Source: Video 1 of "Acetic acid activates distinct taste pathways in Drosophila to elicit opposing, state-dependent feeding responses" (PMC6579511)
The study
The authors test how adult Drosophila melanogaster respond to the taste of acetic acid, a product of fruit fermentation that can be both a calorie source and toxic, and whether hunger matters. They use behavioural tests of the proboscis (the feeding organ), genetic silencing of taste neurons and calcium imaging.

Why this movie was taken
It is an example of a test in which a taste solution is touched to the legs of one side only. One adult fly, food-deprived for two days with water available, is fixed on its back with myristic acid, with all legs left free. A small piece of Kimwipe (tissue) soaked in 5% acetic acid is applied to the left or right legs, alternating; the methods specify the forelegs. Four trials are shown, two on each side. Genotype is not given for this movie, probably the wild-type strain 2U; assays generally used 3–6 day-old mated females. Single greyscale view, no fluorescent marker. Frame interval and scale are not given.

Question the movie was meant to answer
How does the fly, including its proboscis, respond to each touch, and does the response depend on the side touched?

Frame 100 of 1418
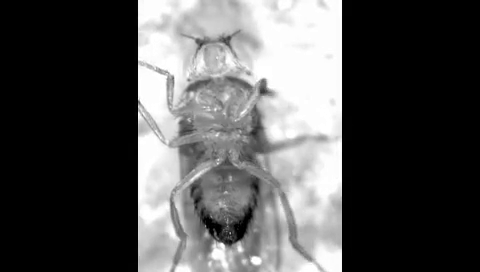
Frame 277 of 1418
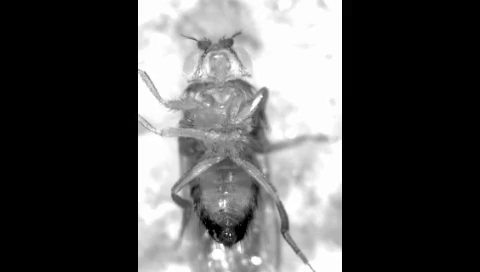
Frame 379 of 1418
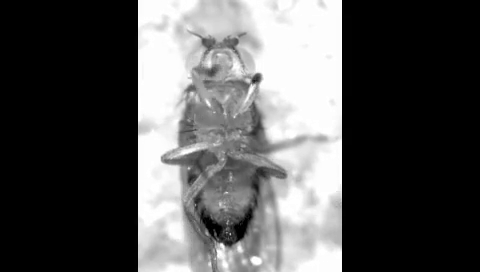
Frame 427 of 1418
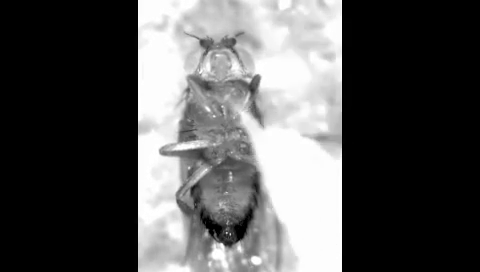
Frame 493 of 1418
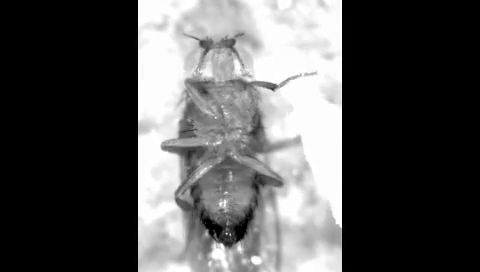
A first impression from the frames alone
Proboscis extension to acetic acid leans toward the touched foreleg and reverses side with every trial. The pale projecting proboscis covers the right antennal base at the first touch (frame 81; 73-88 in the notes). It covers the left at the second (frame 526; 496-625), the right at the third (904-949 in the notes) and the left at the fourth (frames 1214 and 1255). The opposite base stays uncovered by it. Sugar on one leg is known to steer extension. A potentially toxic acid doing the same suggests it enters the appetitive, side-tracking pathway in a starved fly, rather than only a general arousal pathway. The reversal within one animal argues against a fixed anatomical bend. It does not separate taste from wetness or touch.

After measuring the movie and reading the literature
Hungry fly aims its mouthparts toward acid-touched leg
When acetic acid was touched to the legs on one side of one starved fly, its proboscis leaned to that side in all four trials, which is exactly what the movie was published to show.

The movie cannot say whether taste or touch sets the side: it holds no water, dry-tissue or sucrose touch, and the only other movie has the tissue in front of the mouth. What it does show is clear, and already published.

A fly that tastes food with one leg must bring its mouthparts to that side. Here acid-soaked tissue touched image left, right, left, right. I measured how much of each dark antennal base was covered by the pale extended proboscis. The touched side was covered more in all 29 sampled strong-extension frames, grouped as 20 bouts, in four of four trials of one fly. The centre of the pale mass lay on that side of the head with three different midlines, though its distance varied with the midline. Left leans were smaller than right ones, the opposite antenna was sometimes half covered, and frame 496 was nearly central. Between trials the measure stayed low, except for a slow decay after trial 2 without extension.

The untouched foreleg sweeps the head and could push or hide the mouthparts. The lean is also seen with that leg clear in frames 67, 79, 904 and 907, mainly left trials. The antennae also shift about 4 pixels toward the touched side; with strict tracking this is secure in trials 1, 3 and 4 but absent in the well-matched frames of trial 2.

This is the stated purpose of the movie: its legend is 'Directional PER to acetic acid', and figure 1F reports 72% toward, 28% neither and none away, in 53 trials and nine flies. The authors also conclude that the response is appetitive. Sided extension to one-leg sucrose, and bending after one-sided motor neuron activation, were published in 2017 (PMC5315463).

Support for the appetitive route is indirect. Leg acid evokes far more extension than water; pH-matched acid does not evoke it significantly; silencing sugar neurons impairs it. Those tests scored whether flies extended, not in which direction, and the statistics file lists no test for figure 1F in the part I read. Taste-directed feeding reach is about 88% likely, taste-triggered but touch-steered reach about 9%. The observation is confirmed for this fly, and nothing in the main finding is new.

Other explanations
1) Taste triggers extension but touch or wetness sets the side, about 9%. For: no directional water control, tissue lingers near the leg. Against: indirectly, one-leg sucrose and one-sided motor neuron activation give sided extension (PMC5315463); neither excludes touch.
2) The untouched foreleg pushes the proboscis over or hides the other antenna, about 2% as the sole cause. For: it sweeps over the head in many frames, notably most of trials 2 and 4. Against: frames 67, 79, 904, 907 lean with that leg clear, and 496 weakly with it folded. Clear-leg frames are mainly from left trials.
3) Head yaw or body drift alone, about 1%: the head shift is real but the pale mass lies to the touched side of the tracked head midline in 29/29.
4) Fixed anatomical bend: excluded in this fly by reversal; a left-right size difference remains.

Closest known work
PMC6579511 (source, opened in passages): the same movie, result and interpretation, with 53 trials; nothing left new in the main finding.
PMC5315463 (Schwarz 2017, opened in passages): one-leg sucrose gives extension toward that side (its Video 17), citing blowfly work (Yetman and Pollack 1987); unilateral MN2 activation bends the haustellum to its side (two flies). Differs in tastant.
PMC7316511 (McKellar 2020, opened in passages): directed proboscis reaching including head angle, measured only in the vertical plane. What is left: a small sideways head shift, secure in 3 of 4 trials.
PMC9292995 (searched for side terms, no match).

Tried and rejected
Leg occlusion or push, body drift, choice of midline, near-duplicate frames, inter-trial windows. Video 2 rejected as a second one-sided case. Template tracking of the head fails in several full-extension or leg-covered frames, so the 4-of-4 head-shift claim was narrowed to 3 of 4.

